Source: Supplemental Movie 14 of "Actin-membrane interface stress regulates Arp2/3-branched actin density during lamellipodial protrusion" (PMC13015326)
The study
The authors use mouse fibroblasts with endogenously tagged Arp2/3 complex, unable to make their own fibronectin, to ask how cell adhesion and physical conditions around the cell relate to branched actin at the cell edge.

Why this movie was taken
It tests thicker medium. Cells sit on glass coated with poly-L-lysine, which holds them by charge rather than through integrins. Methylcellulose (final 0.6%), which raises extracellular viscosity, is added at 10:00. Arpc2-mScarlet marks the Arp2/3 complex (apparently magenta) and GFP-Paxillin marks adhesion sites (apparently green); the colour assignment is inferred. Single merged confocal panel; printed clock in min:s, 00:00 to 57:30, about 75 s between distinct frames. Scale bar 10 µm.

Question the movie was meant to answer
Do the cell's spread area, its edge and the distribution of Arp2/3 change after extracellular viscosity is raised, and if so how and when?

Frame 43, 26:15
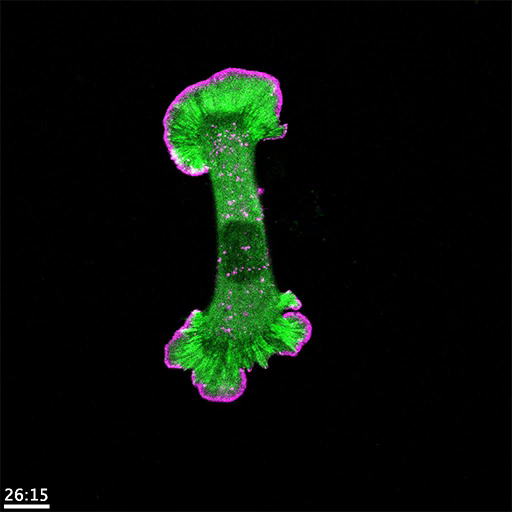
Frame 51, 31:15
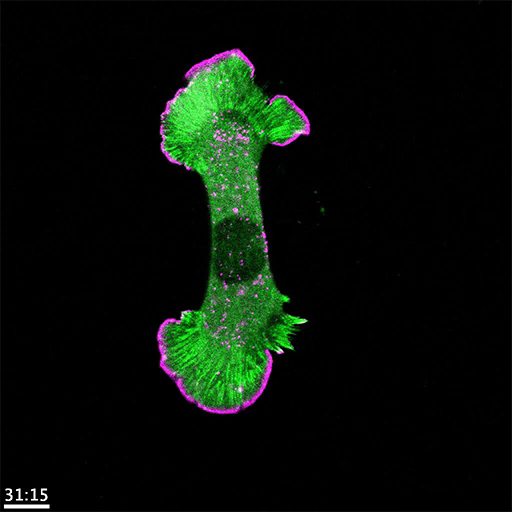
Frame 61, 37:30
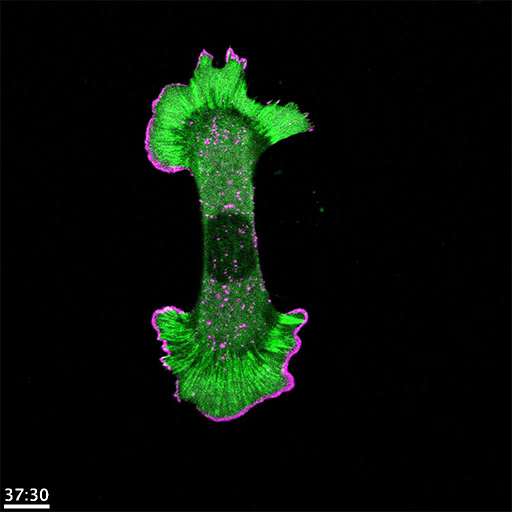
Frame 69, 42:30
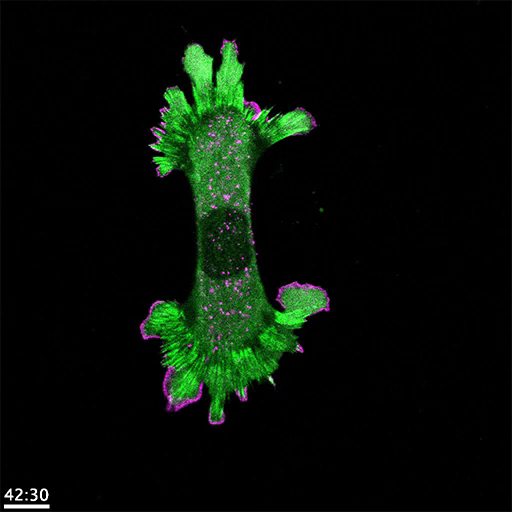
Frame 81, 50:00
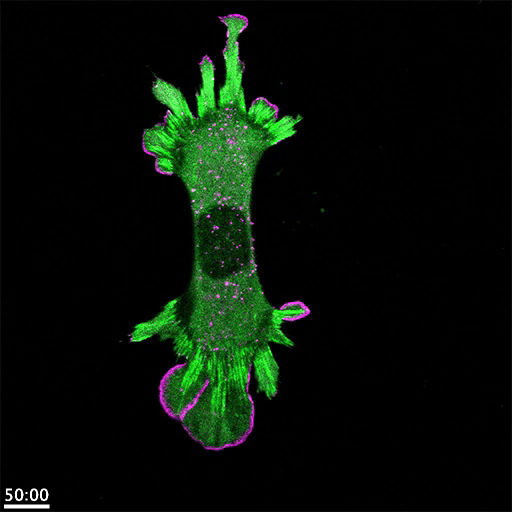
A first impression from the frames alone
The same adhesion spike repeatedly seeds a lamellipodium that wraps around it. Seen: at one side of the lower end, a paxillin spike has Arp2/3 overlapping its tip at 30:00 to 35:00, becomes a rimmed lobe at 37:30 to 40:00, fans out by 42:30 and collapses to a spike by 47:30. Arp2/3 then encloses a single paxillin bar at 50:00, and a roughly symmetric lobe surrounds it at 52:30 before it fails again by 57:30. Other spikes also regrow (23:45 to 26:15, and beside the lower fan around 47:30). Inference: a residual adhesion may keep local memory through integrin, FAK or Rac signalling and restart branching after a refractory pause. The surprise is that this happens on poly-L-lysine in a cell without its own fibronectin. Arp2/3 resting on the spike tip for about five minutes before expansion could be a primed state.

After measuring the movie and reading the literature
Cell edge regrows around leftover adhesion streaks
At one corner of one fibroblast in thick medium, a thin sheet formed, collapsed to narrow adhesion streaks and regrew around a streak twice, but the second regrowth used a newer streak about 2 micrometres from the first, and across both cell ends new growth did not favour the streaks present just beforehand.

The causal tests this idea needs (integrin, FAK or Rac perturbation, and a second treated cell with paxillin) cannot be run here, so what follows is description of one cell.

At one lower corner of this methylcellulose-treated fibroblast, a sheet grows and collapses repeatedly. Cell area in a fixed box peaks three times, at 26:15, 42:30 and 52:30, and Arp2/3 rises and falls with it. In the last two episodes Arp2/3 first coats a bare paxillin spike, then lifts away as a rim and leaves the spike as the midrib of a lobe. Similar lobes are visible at the lower right and upper end, but were not counted.

The claim that it is the same spike fails in the one comparison available. The first spike is a ridge at y=320-321. The second lobe-forming bar is a ridge at y=311, about 2.2 um away, which appears inside the previous lobe and coexists with the first for several frames. The place is reused; the adhesion changes. Dwell also differs, over 10 minutes against a few minutes, so a fixed primed pause is not supported.

Do new rims generally prefer streaks? Over the whole outline, slightly (z about 2.5), but that includes the smooth waist, which has neither. Within the ends, 109 new rim patches show no preference (z=-0.39), while planted onsets gave z=15.7. Streaks five minutes earlier do predict onset weakly, but in this cell only because they mark recently covered ground (z=-0.07 after correction; recent coverage z=2.9). The untreated cell gives the opposite: streaks survive the correction (z=2.64) and coverage does not (z=0.9). So adhesion memory is not excluded, my occupancy account is not general, and nothing measured ties either to viscosity.

My best account, for this cell, is that a collapsing sheet leaves projections and the next Arp2/3 front starts on one and refills vacated ground. Tethering and signalling are inferred. The poly-L-lysine surprise is softened by 10% serum and possible secreted matrix.

Figure 5A shows this cell, but neither Figure 5 nor the passages read discuss regrowth; other figures were not opened as images. The nearest work opened couples spike adhesions to cycling lamellipodia on fibronectin. What remains new is small: two spikes bearing Arp2/3 that became lobes, in contrast to filopodial Arp2/3 patches that did not, and one change of seed streak.

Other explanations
(1) Residual-adhesion memory through integrin/FAK/Rac with a refractory pause (the reader's idea), about 20%. For: repeated wrapping of paxillin spikes; lagged streak effect in control 13; adhesion-to-Rac signalling is established and cited in the paper. Against: different streaks, unequal dwell, unequal peak spacing (about 16 then 10 min), no zero-lag preference in the ends. The deciding tests (blockade, Rac sensor) cannot be run here.
(2) Geometry or general excitability of the edge, about 20%. For: many onsets on broad edges and cycling at both ends by eye; the paper cites WAVE preference for saddle curvature. Against: convexity was not a positive predictor in the whole-outline test (z=-3.2 to -1.7).
(3) Artefact (frame doubling, display scaling, focus), about 5%. Doubling is accounted for and the outline moves with its own rim.
The poly-L-lysine surprise is weakened: culture and imaging medium had 10% serum and the authors do not exclude other secreted ECM; whether integrin ligand was present is untested.

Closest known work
Nearest, PMC4167701 (opened, passages): integrin adhesions on filopodial shafts are overrun by lamellipodia that cycle around them on fibronectin, and stabilise lamellipodia locally on soft gels. Same: spike adhesions coupled to local protrusion-retraction cycles. Differs: fibronectin, cycles of about a minute, no Arp2/3 marker, no viscosity. Left as new: only the minutes-long cycle with labelled Arp2/3 in methylcellulose on poly-L-lysine, and the change of streak between two rounds, in one cell.
PMC2639383 (opened, passages): Arp2/3 patches in MEF filopodia (53 filopodia, 11 cells) did not become larger protrusions; here two Arp2/3-bearing spikes did.
PMC5651867 (opened, passages): integrin, vinculin and Arp2/3 at filopodial tips restart filopodial extension; filopodia with myosin X, not lobes.
PMC9646524 (opened, passages): raised viscosity gives dense Arp2/3 networks and more, larger, front-located focal adhesions; no regrowth described in the passages read.
PMC6930425 (not opened, abstract only): paxillin supports local Rac activation.

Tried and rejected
Whole-outline randomisation (z about 2.5 for streaks) set aside because it mixes active ends with the waist; it vanished in the ends. Lagged streak effect in the treated cell (z=2.0-2.4) is explained by prior occupancy, but the same correction fails to remove it in control 13 (z=2.64), which counts against my reading. DMSO movie 9 lagged z=-1.29; occupancy was not tested there. Convexity as a driver was not supported. Nuclear-region registration gave growing shifts and was not used; positions are in fixed image coordinates, with a background speck moving by a few px at most apart from one mislocated reading. Circular-shift p values treat frames and ends as independent and are uncorrected for several lags and thresholds, so z near 2-3 is weak either way.

